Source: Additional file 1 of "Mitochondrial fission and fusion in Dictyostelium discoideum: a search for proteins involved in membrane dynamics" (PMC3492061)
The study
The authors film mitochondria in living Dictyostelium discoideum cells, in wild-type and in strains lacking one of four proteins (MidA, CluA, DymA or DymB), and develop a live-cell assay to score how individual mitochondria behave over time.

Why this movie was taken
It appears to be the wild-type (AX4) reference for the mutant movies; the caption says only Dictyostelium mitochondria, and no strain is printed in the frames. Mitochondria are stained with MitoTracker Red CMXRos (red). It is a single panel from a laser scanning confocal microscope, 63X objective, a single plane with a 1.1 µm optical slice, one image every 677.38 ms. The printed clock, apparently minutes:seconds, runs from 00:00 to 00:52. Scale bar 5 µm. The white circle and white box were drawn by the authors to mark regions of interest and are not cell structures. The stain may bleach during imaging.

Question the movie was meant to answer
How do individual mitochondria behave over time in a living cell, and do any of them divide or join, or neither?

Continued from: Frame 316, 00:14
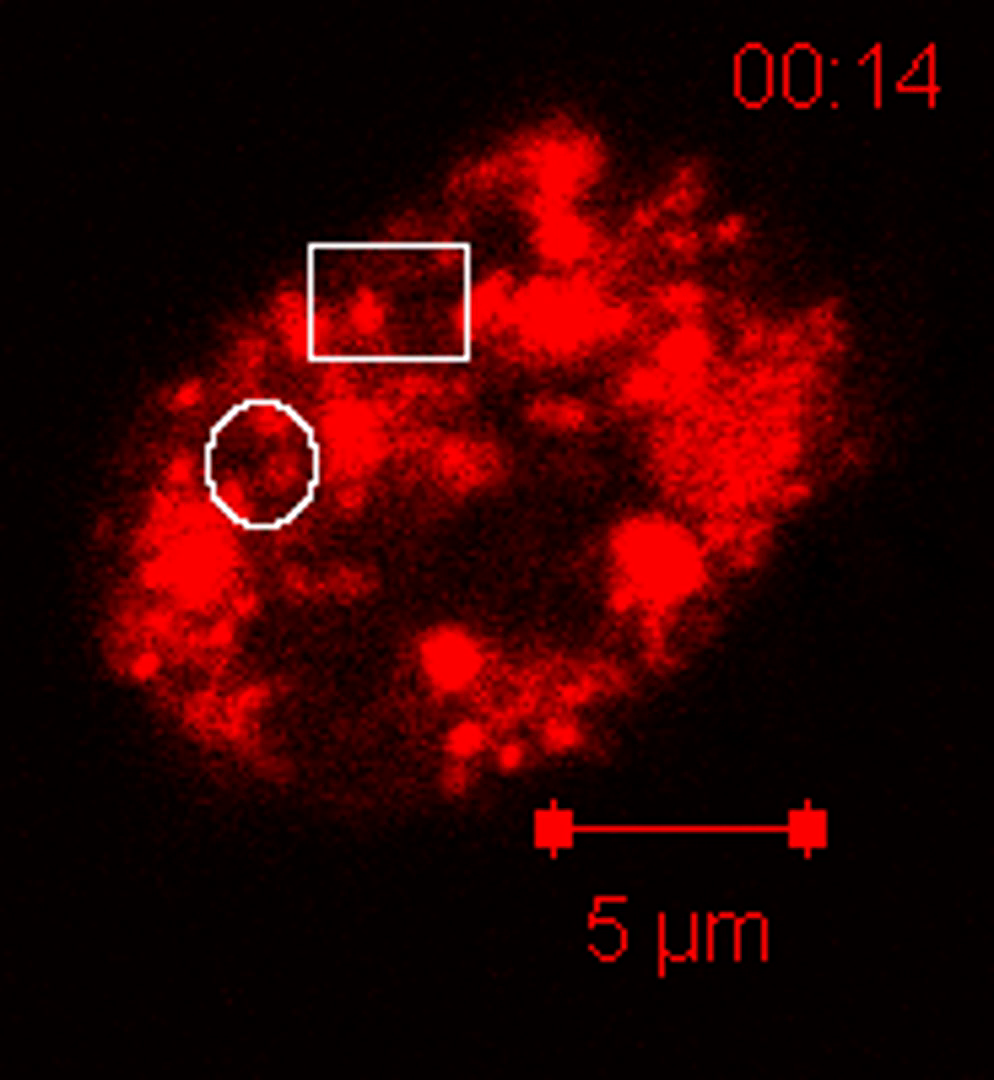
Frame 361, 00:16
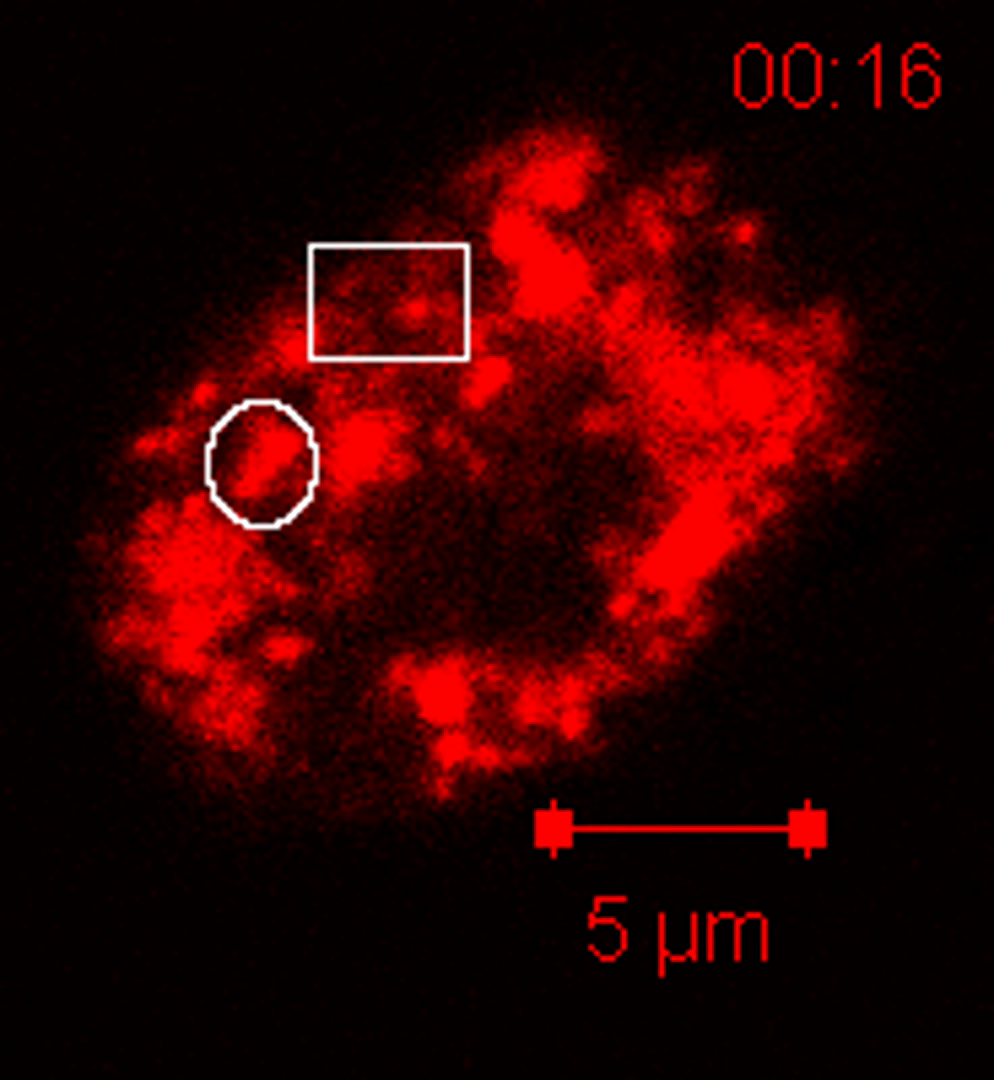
The circle now holds its clearest fusion candidate, still unproven. At 00:15 two small mitochondria appear there, centres about 1.1 µm apart; by 00:16 one slanted, continuous body lies in their place. Fusion would join their membranes and mix their matrices, but two mitochondria touching end to end within a 1.1 µm slice look identical, so they must stay joined.

Beside the box, the neighbouring crowd loses a lobe as a separate mitochondrion about 1 µm long appears roughly 1.2 µm away, nearer the interior. Fission could produce this within one scan, but so could a packed mitochondrion pulling free or entering focus. The box's dim mitochondrion apparently shifts about 1 µm toward that crowd.

At the lower margin, the round mitochondrion returns to within about 1.1 µm of its neighbour and the three beads blur together, supporting reversible contact. Opposite the circle, the compact body lengthens along the crowd, leaving the earlier fusion candidate unresolved. A small interior mitochondrion rounds, persists for two scans, then fades, probably leaving focus.

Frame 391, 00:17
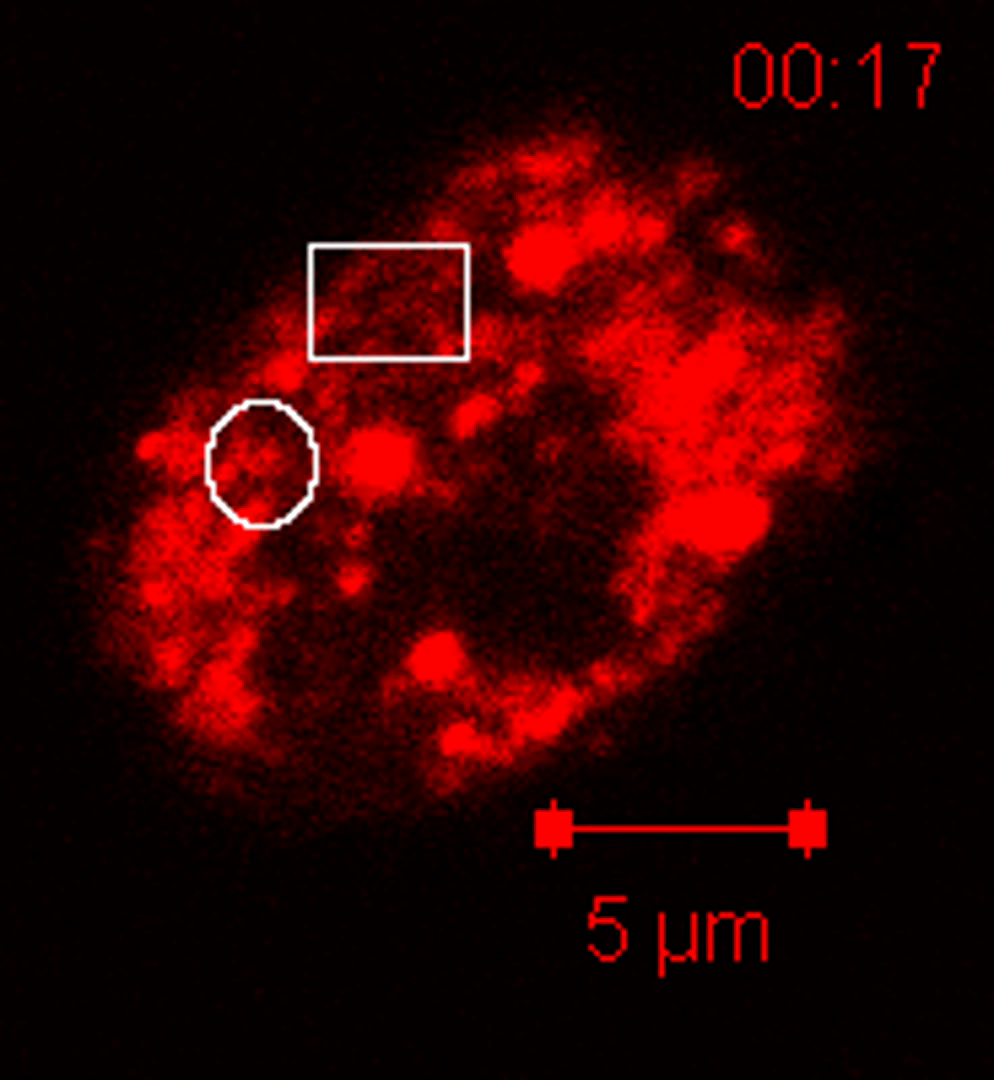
The circle's fusion candidate never splits back, but it leaves the slice too soon to be settled. Its slanted body, about 1.7 µm long at 00:16, held as much stain and area as the two mitochondria it replaced, so neither partner had simply dropped out. It stays single for one more scan, shortening to about 1.4 µm, then dims to faint, scattered signal by 00:17. Shortening after joining would suit fusion, but two mitochondria touching end to end and tilting out of focus would fit as well. The box's dim mitochondrion fades too, ending that trail.

A new fission candidate lies between the box and the interior. The mitochondrion that left the crowd shifts about 0.7 µm and gains a narrow extension with a small bead at its tip. In the next scan the connection has weakened and the two centres sit about 1.3 µm apart. A thinning neck suits division, but the bead was absent at 00:16, so a second mitochondrion entering focus end to end is equally plausible.

The lower-margin mitochondrion pulls away again, from about 1.1 to 1.7 µm, confirming reversible contact. Opposite the circle, the compact body swings crosswise yet stays in one piece, as a single mitochondrion turning would, although crowding still hides its origin.

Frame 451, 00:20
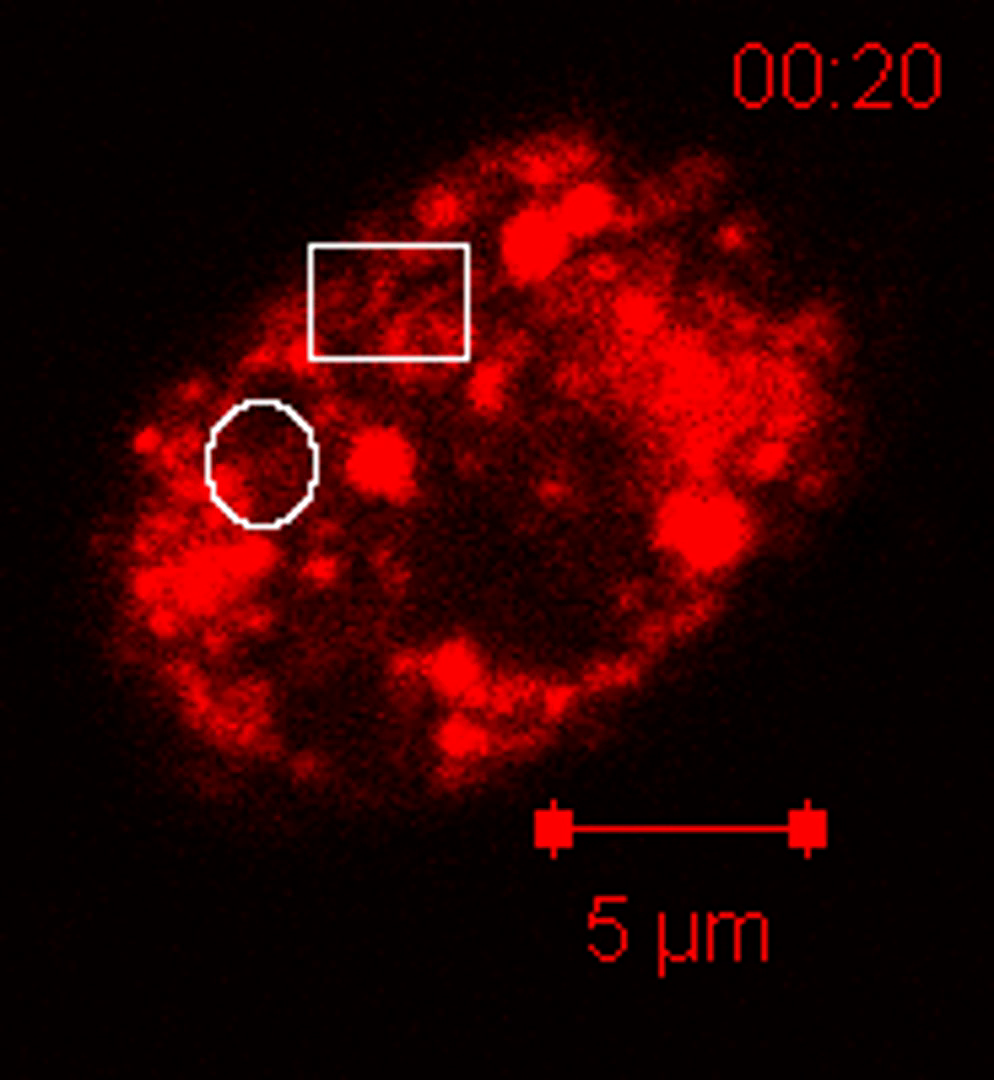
The fission candidate between the box and the interior fails the persistence test. Its bead fades by 00:18, the parent briefly keeps a faint shoulder, and by 00:20 only one short mitochondrion remains, about 1 µm long. A bead passing through the slice explains this best, though it may have been drawn back to the parent.

In the crowd beyond the box, a round mitochondrion and a smaller one come into close contact by 00:18 and stay there to 00:20. Their outline blurs at 00:19, but the notch between them returns, centres about 1.2 µm apart. They look like two mitochondria pressed together, so fusion remains unproven.

Opposite the circle, the compact body narrows, then rounds to about 1.8 µm, consistent with continued turning. The round mitochondrion beside the circle barely moves, while a small neighbour appears to drift about 0.7 µm, again arguing against uniform flow. The circle and box show no traceable event.

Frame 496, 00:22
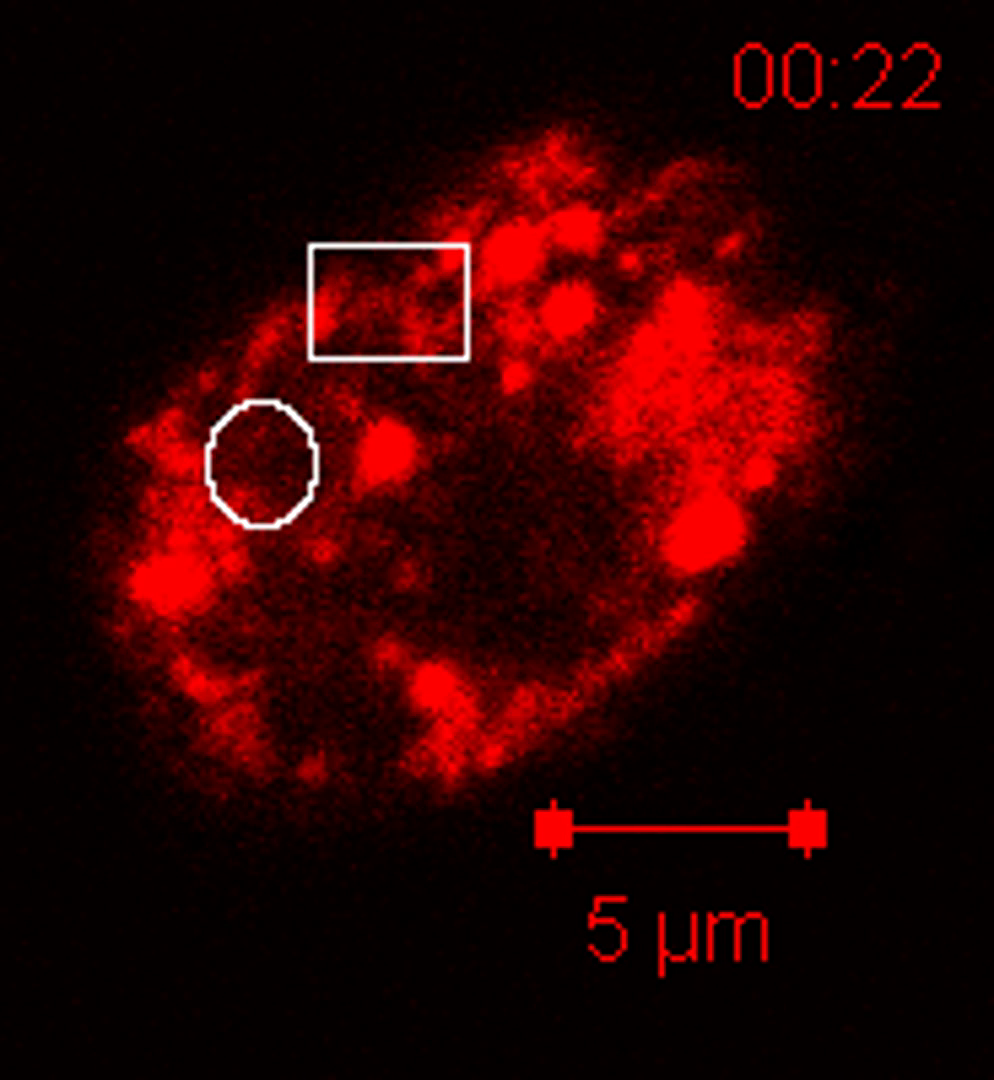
The pair beyond the box now looks like contact and release rather than fusion. Its two mitochondria stay pressed together until 00:20, then a narrow dark gap reopens as they swing and drift about 0.5 µm toward the box, though their centres only go from about 1.2 to 1.4 µm.

A third round mitochondrion, about 1 µm across, becomes distinct about 1.6 µm from the larger partner. It brightens almost in place from faint signal, without pinching from either partner, so it probably rose into the slice. An interior mitochondrion flares and vanishes by 00:21, another likely focal passage.

At the lower margin, the gap between two mitochondria fills with stain late in 00:20, and they remain linked through 00:22. This is the new fusion candidate, but the lower one has lost its outline and this group has touched and parted before. Beside the circle, the marginal crowd dwindles to one round body, by dispersal or focus loss. The compact body opposite stays whole.

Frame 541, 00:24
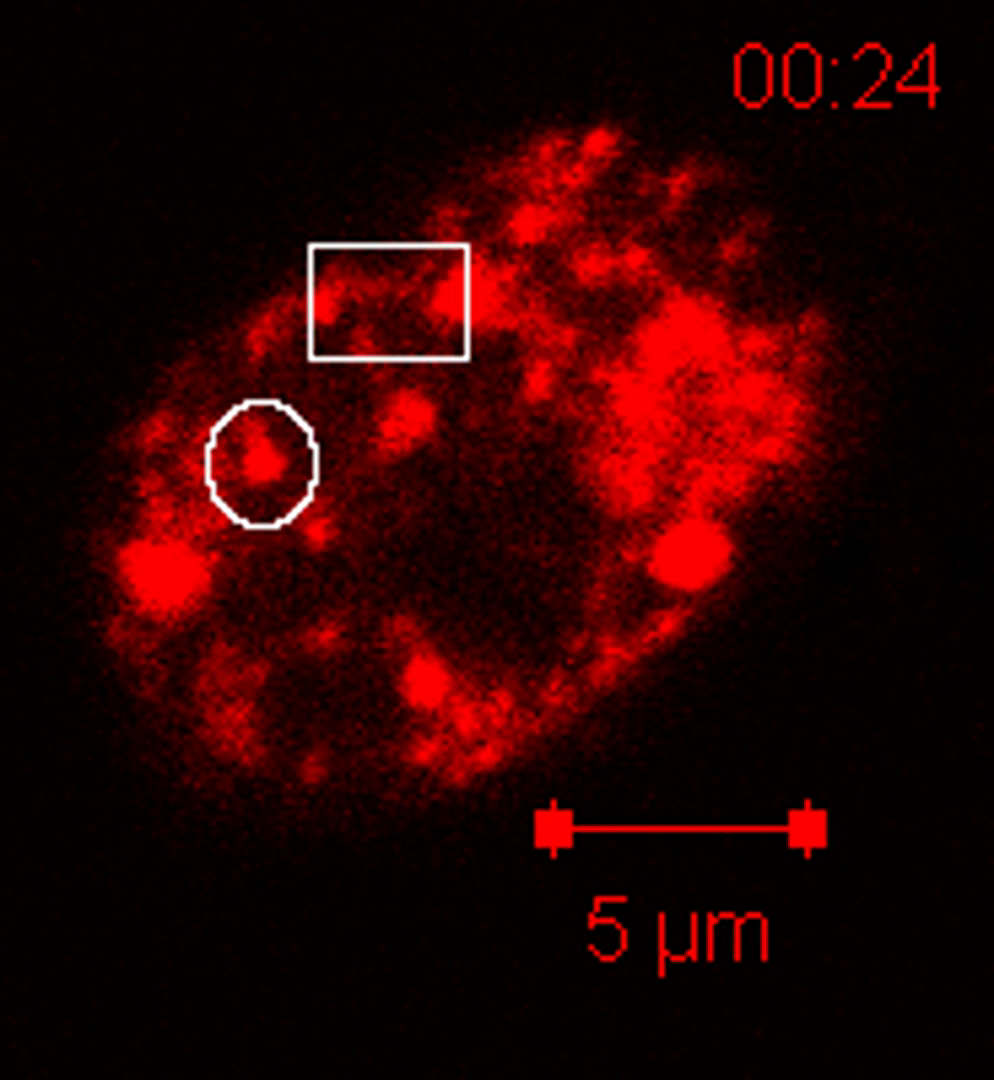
The pair beyond the box separates, settling that it was contact and release. Its larger mitochondrion travels about 1.1 µm over three successive scans (roughly 0.5 µm/s), reaching the box's edge. Its former partner shrinks and dims near its old place, probably leaving the slice. Motor transport or local stirring could carry one and not the other. The third round mitochondrion persists, then vanishes within one scan beside the large crowd, by focus loss or merging into it; fusion cannot be read from that.

At the lower margin, the upper mitochondrion becomes compact again while the signal below breaks into small, blurred bodies. Faint stain still bridges them, but this weakens the fusion candidate.

In the circle, faint signal condenses into a distinct mitochondrion about 0.8 µm across with a short upward projection. It has no visible parent, so it probably rose into focus. The round mitochondrion nearby shifts about 0.8 µm and dims without splitting. The compact body opposite rounds up, still whole.

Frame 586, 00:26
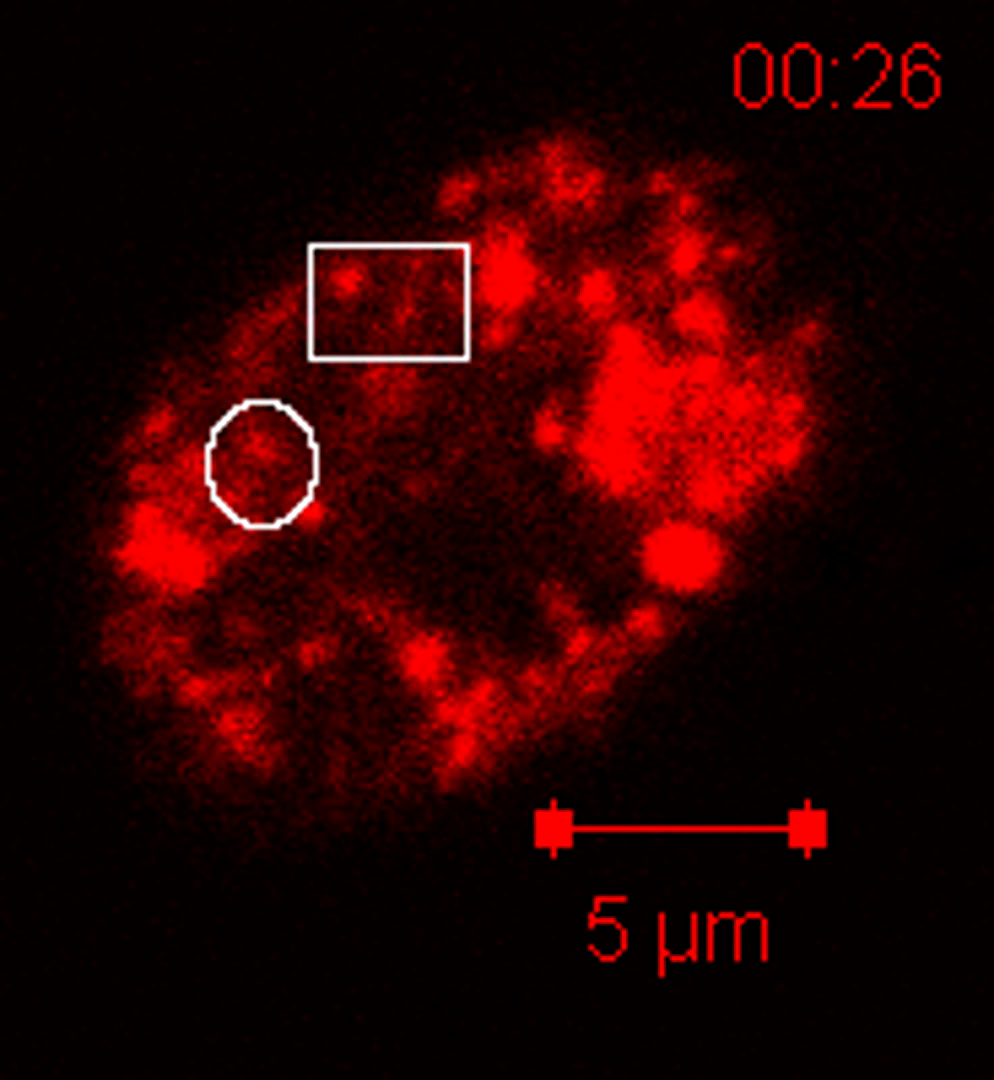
The upper crowd yields a new fission candidate. A mitochondrion just over 1 µm long with a dim tail gives way, in the last scan before 00:26, to two bodies about 1.3 µm apart with a dark gap between them. Division could fit, but no neck is seen to narrow, and the tail may already have been a second mitochondrion rising into focus, so they must stay separate and traceable.

The mitochondrion that had travelled to the box's edge reverses and backs away about 0.8 µm. Opposing motors or shifting cytoplasmic flow could do this. Near the interior, a small mitochondrion appears as a slanted rod, shortens, then rounds up beside the large crowd about 1 µm from its start, consistent with turning.

The circle's mitochondrion loses its projection and fades, as does the round one between circle and interior; both probably left the slice. At the lower margin, the upper mitochondrion briefly becomes elongated, then rounds up mostly apart from its neighbours, further weakening fusion. The compact body opposite stays whole.

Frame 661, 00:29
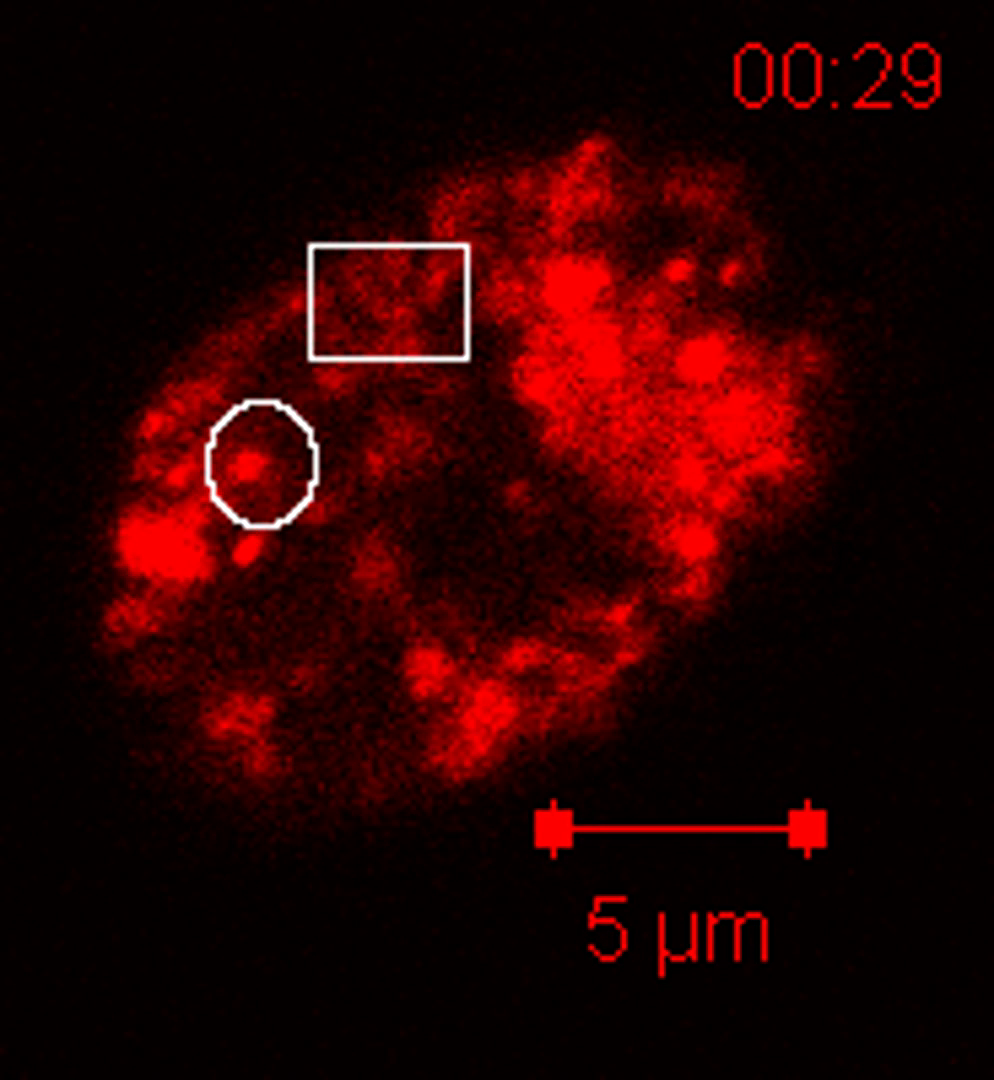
The compact body opposite the circle, whole for about 15 s, finally breaks up or leaves focus. It narrows by 00:28 while abutting the crowd, then gives way in the last scan to a small mitochondrion and a dimmer one, centres about 0.9 µm apart. Fission could do this, but most of the parent's stained area is unaccounted for, so tilting out of the slice or a cluster dispersing is at least as likely.

The upper crowd's fission candidate fails. Its two bodies are lost as neighbours crowd in, and the beads there by 00:29 cannot be traced to them. The crowd's inner edge spreads about 1 µm toward the interior and absorbs the small mitochondrion beside it, probably by packing rather than fusion.

In the circle, a round mitochondrion about 0.7 µm across brightens from faint signal and persists, again suggesting focal entry. At the circle's lower, inward edge, one small body is briefly joined by a second about 1 µm away, but both fade by 00:28; another small mitochondrion brightens directly below the circle by 00:29. At the lower margin, the upper mitochondrion stays close to its neighbours but distinct.

